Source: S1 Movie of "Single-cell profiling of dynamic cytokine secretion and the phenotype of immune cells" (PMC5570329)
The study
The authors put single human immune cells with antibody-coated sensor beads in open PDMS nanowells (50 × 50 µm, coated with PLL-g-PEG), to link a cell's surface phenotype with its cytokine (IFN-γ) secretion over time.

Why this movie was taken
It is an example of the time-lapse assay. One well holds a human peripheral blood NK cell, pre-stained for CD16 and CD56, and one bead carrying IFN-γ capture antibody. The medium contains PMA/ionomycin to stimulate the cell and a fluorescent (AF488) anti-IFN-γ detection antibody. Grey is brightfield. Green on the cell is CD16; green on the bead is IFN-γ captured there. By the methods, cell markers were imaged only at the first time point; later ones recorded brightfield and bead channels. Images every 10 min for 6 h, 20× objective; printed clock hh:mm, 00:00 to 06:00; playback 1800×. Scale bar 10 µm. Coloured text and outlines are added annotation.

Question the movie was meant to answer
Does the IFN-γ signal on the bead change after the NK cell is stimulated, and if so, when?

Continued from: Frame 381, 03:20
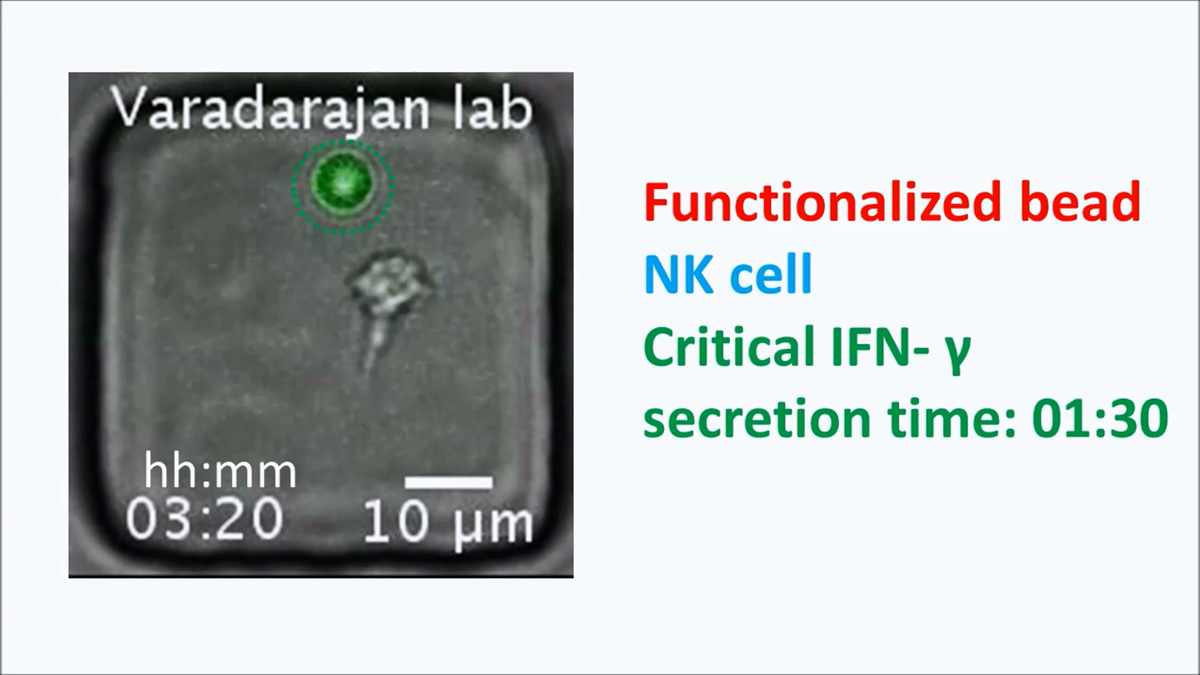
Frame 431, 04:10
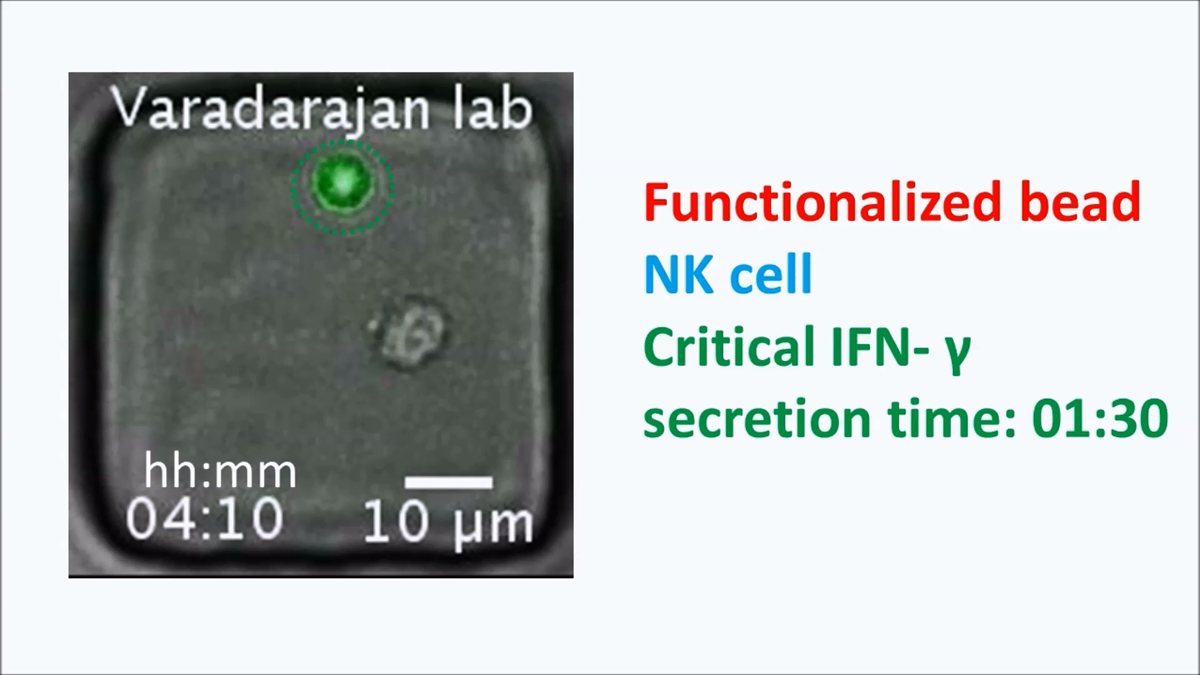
The NK cell makes a loop, about 35 µm of path in 50 min but only about 5 µm of net displacement. It travels about 11 µm away from the bead by 03:30, slows as it reaches the far part of the well by 03:50, then covers about 10 µm back in the next step and ends compact, with one small knob, roughly 19 µm from the bead. This favours crawling with repeated repolarisation over steady drift or attraction.

The 03:20 tail now looks less like a uropod, because the cell next moved in the direction it pointed; it may have been a leading protrusion. The thin processes at 03:30 and 03:40 instead point roughly back along the path, probably membrane left at weak attachments as myosin retracts the rear. At 03:40 a second, thicker and beaded process reaches toward the far wall, near where the body goes next. Rounding at 03:50 and 04:10 shows that this polarity is short-lived.

Captured IFN-γ creeps up by about 15% over the 50 min, whether the cell is 14 or 26 µm away. The bead is therefore not yet full, and the cell is probably still releasing cytokine, though IFN-γ already in the well could supply part of this.

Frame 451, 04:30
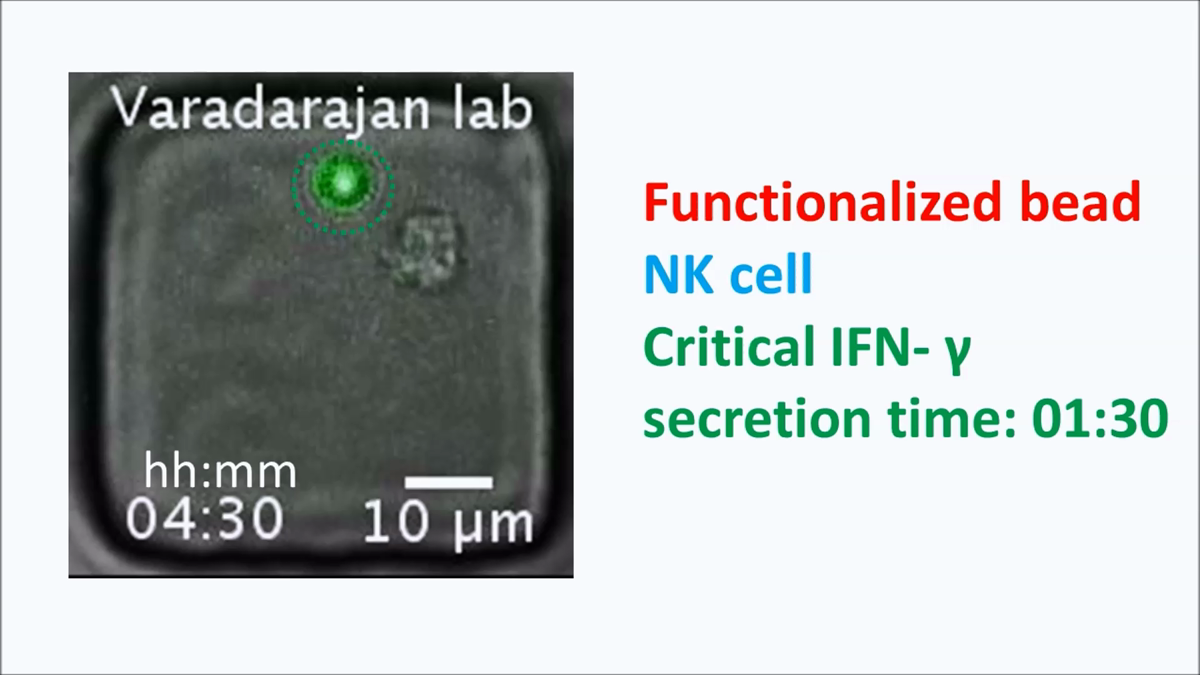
The NK cell is still crawling after 270 min of PMA/ionomycin, and here its shape predicts its path. It first shifts only about 4 µm but elongates, sending a narrow, rounded protrusion about 4 µm long toward the bead-side wall. In the next 10 min it moves about 8 µm roughly that way and rounds up about 13 µm from the bead. Actin probably pushed out this leading edge before myosin contraction brought the body along. Reshaping before moving argues against passive drift, though this one return toward the bead does not show attraction.

By 04:30 the cell looks broader, lower in contrast and ragged along one edge, suggesting spreading or a focus change rather than clear damage. It also carries a very faint fluorescent speckle, which could be residual CD16 label, detection antibody on IFN-γ at the surface, or noise; it must recur to count.

After its long, slowing climb, captured IFN-γ barely rises in these 20 min despite the closer cell. It may be reaching a plateau, which could mean that release has fallen or that the bead or detection reaction is near its limit.

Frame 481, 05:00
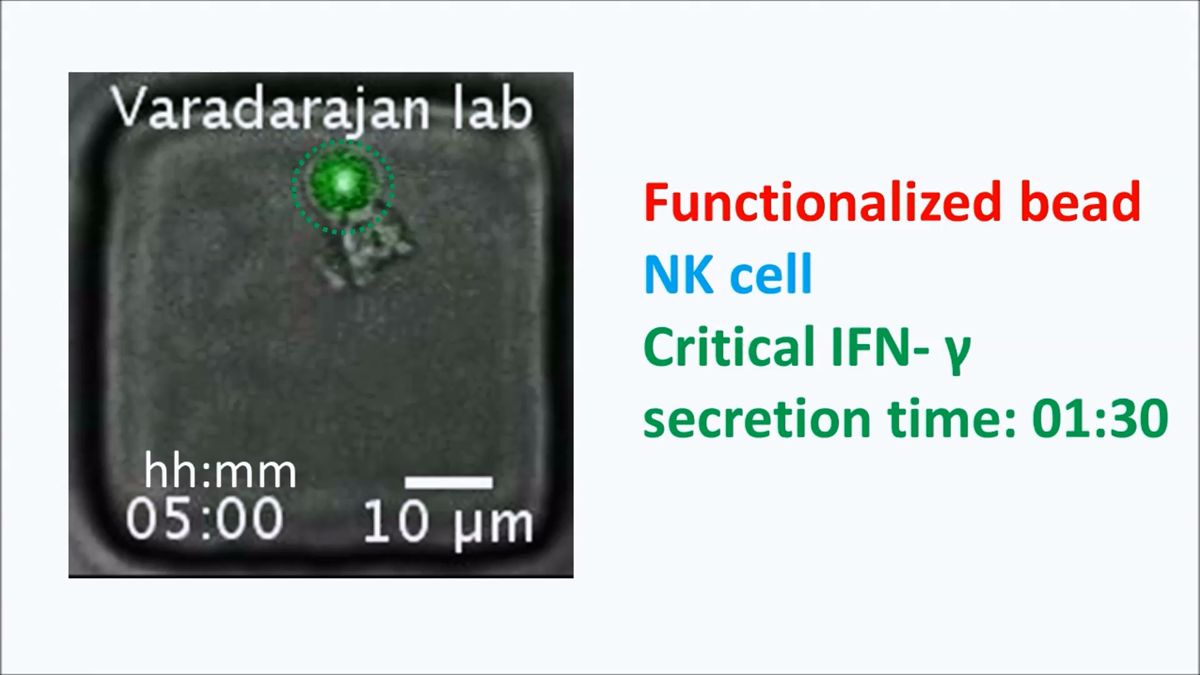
The NK cell is still moving at 300 min and now reaches the bead, apparently touching it for the first time since about 00:20. It does not come straight: it first backs off about 5 µm and rounds up, then makes a fast move of roughly 11 µm across the well, mostly past the bead, and finally turns about 6 µm toward it. This favours wandering over attraction, and contact with the capture antibodies need not mean adhesion.

Two round dark spots show inside the cell at 04:40 and 04:50, perhaps vacuoles, although focus can exaggerate them. A small knob, like the one at 04:10, appears by 04:50 on the side facing the direction of travel. By 05:00 it looks almost separate, but it has shifted along with the cell, so it is probably still tethered: a protrusion or bleb rather than debris left behind. Early ionomycin stress or fragmentation remains possible, so the fate of both matters.

A faint fluorescence, barely above background, lingers on the cell at 04:40 and 04:50, so the earlier speckle is neither clearly real nor clearly noise. Captured IFN-γ shows no jump even at contact, consistent with a bead or detection reaction near its limit, or with slowed secretion.

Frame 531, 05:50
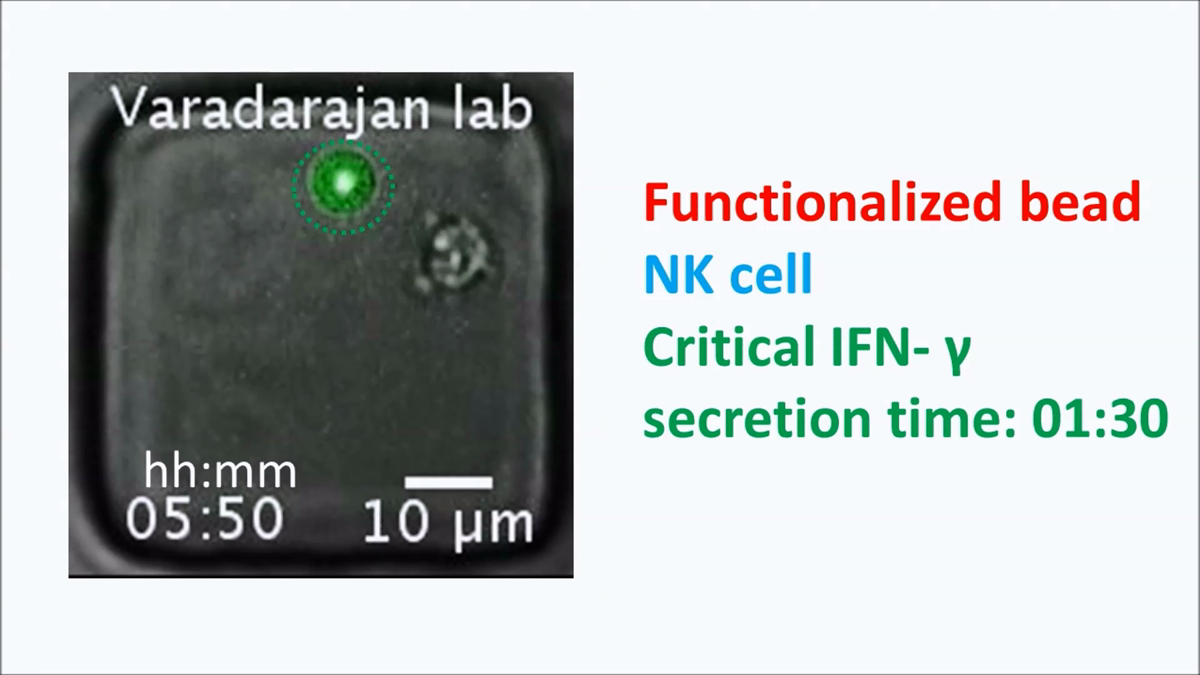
The NK cell stays close to the bead for about 30 min, then leaves, so the contact at 05:00 was not a lasting attachment. It edges about 4 µm along the bead by 05:10, swings back about 5 µm by 05:20, then moves about 8 µm around the bead again, past its 05:10 position, by 05:30, always 9 to 10 µm from the bead's centre. By 05:40 it has withdrawn to about 16 µm, and it shifts only about 1 µm more by 05:50.

From 05:00 to 05:30 the cell holds almost the same outline, with one pointed corner and the same knob, and only shifts and turns as a unit. Its earlier steps nearly always came with reshaping, so here the cell has probably stiffened and is being carried or tumbled, and this stretch is weak evidence for crawling. Reshaping returns at 05:40, when ragged projections trail on the side it has left, and by 05:50 the cell is compact with two small knobs facing the bead. That favours reversible membrane remodelling over progressive fragmentation, although mild ionomycin stress cannot be excluded.

Captured IFN-γ stays high without a clear rise through this long close pass. The bead is retaining its cytokine, but either slowed secretion or an assay near its limit would look the same.

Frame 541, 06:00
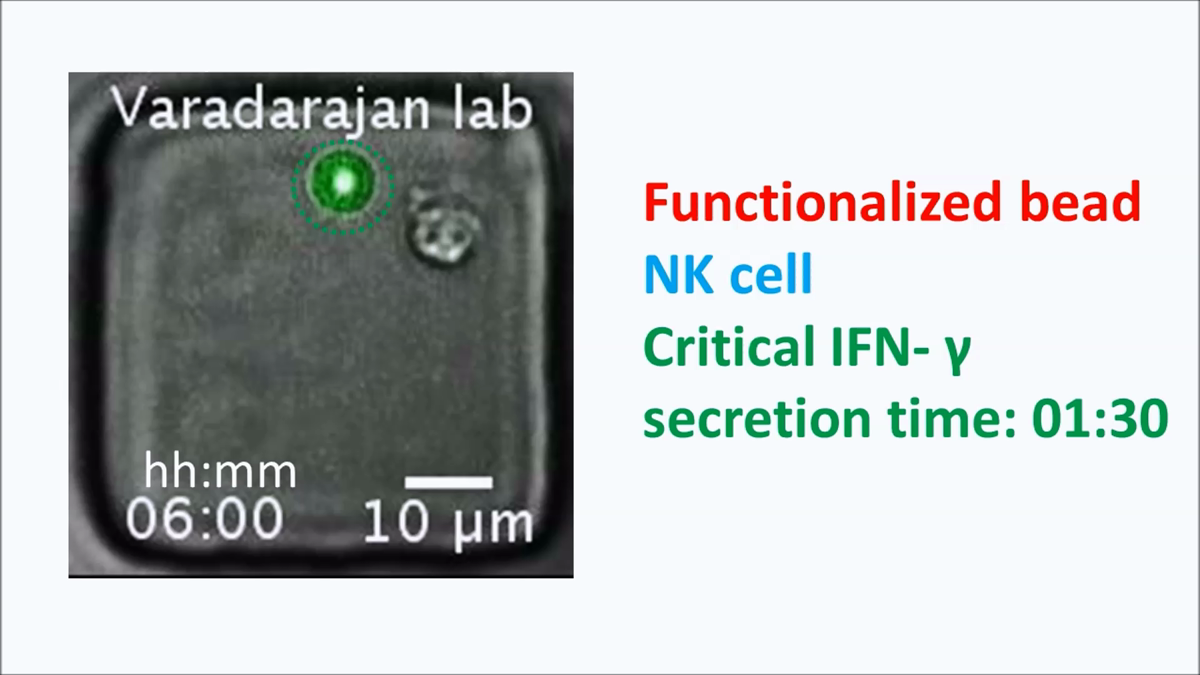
The NK cell ends the 6 h recording compact and still shifting slightly, about 3 µm toward the bead to roughly 13 µm away. So small a step could be slow crawling or drift. One of the two knobs seen at 05:50 persists on the bead-facing side and moves with the body, while the other is no longer visible. It was probably drawn back in by cortical actomyosin, although detachment or a focus change could also hide it. The cell now has a smooth, distinct rim and two dark spots inside, like those at 04:40 and 04:50 and perhaps vacuoles, but brightfield contrast has also changed. It has not obviously swollen or broken up, so overt death is unlikely, though viability is not measured.

Captured IFN-γ remains high and steady. The movie therefore answers its question: the bead signal appears at about 00:40 to 01:00, is called at 01:30 when it is a little under half its final level, keeps rising ever more slowly until about 04:10 to 04:30, and is retained to 06:00. Whether secretion stopped or the assay neared its limit remains unresolved.

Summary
PMA and ionomycin bypass the NK cell's receptors, activating protein kinase C and calcium signalling. From other work, these switch on IFN-γ production. The cell releases IFN-γ into the open-topped well, where it diffuses to the bead, is held by capture antibody and binds fluorescent detection antibody. The bead therefore records accumulated cytokine, not secretion rate.

At 00:00 the cell is CD16-positive and the bead blank. A faint bead signal appears around 00:40, is clear by 01:00 and grows through 01:30, while the label on the cell is nearly lost by 01:10. The signal more than doubles again after 01:30, rising ever more slowly until about 04:10 to 04:30, then stays level to 06:00. Meanwhile the cell roams the well, nearing the bead around 00:20, passing it at 03:00 and lingering beside it from 05:00 to 05:30, without settling there. Its repeated reshaping and reversals suggest actin-driven crawling, at least until about 04:30, which makes leakage from a dying cell less likely. From 05:00 to 05:30 it moves with an almost fixed outline, so drift probably contributes there. It ends compact, with no obvious swelling or break-up.

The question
Yes, the bead's IFN-γ signal changes after stimulation. It is absent at 00:00, faint at 00:40 and clear at 01:00. At 01:30, which the authors mark as the critical secretion time, it is a little under half its final level. It passes half at about 01:40, nine tenths at about 03:30, and levels off by about 04:10 to 04:30. The movie clearly answers whether the signal changes, and gives its onset to within a few 10-min frames. It answers only partly what the cell did: release must precede detection, the stimulus was already present when the clock started, no unstimulated or cell-free well is shown, and the slowing rise could mean that secretion fell or that the assay neared its limit.

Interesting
1. Label leaves the cell as the bead signal rises: about half is gone by 00:20 to 00:40 and nearly all by 01:10. PMA-driven ADAM17 shedding of CD16 is plausible (moderate confidence; PMC4376770), but internalisation or bleaching could contribute. Shed, labelled CD16 sticking to the bead is unlikely, and the bead signal goes on rising for three hours after the cell's label is gone. Test with an ADAM17 inhibitor, a separate CD16 fluorophore, and wells without detection antibody.

2. The cell keeps reshaping and moving while the bead signal is still rising, up to about 04:30, so motility and secretion appear compatible; whether it secretes later is unknown. Passive drift could add to its steps (moderate confidence), and probably dominates from 05:00 to 05:30. Test by tracking stimulated and unstimulated cells with an actin inhibitor, and by replacing the bead with a fresh one during the plateau to detect ongoing release.

3. Small knobs appear at 04:10 and from 04:50, dark internal spots at 04:40, 04:50 and 06:00, and the outline is nearly rigid from 05:00 to 05:30. These may be reversible blebs, vacuoles and a resting phase, or early ionomycin stress; focus changes could mislead (low confidence). In other work, 16 h of 2 µM ionomycin lowered NK-cell viability (PMC4805247). Test with annexin V, a dead-cell dye and a membrane label, comparing lower ionomycin doses and longer imaging.

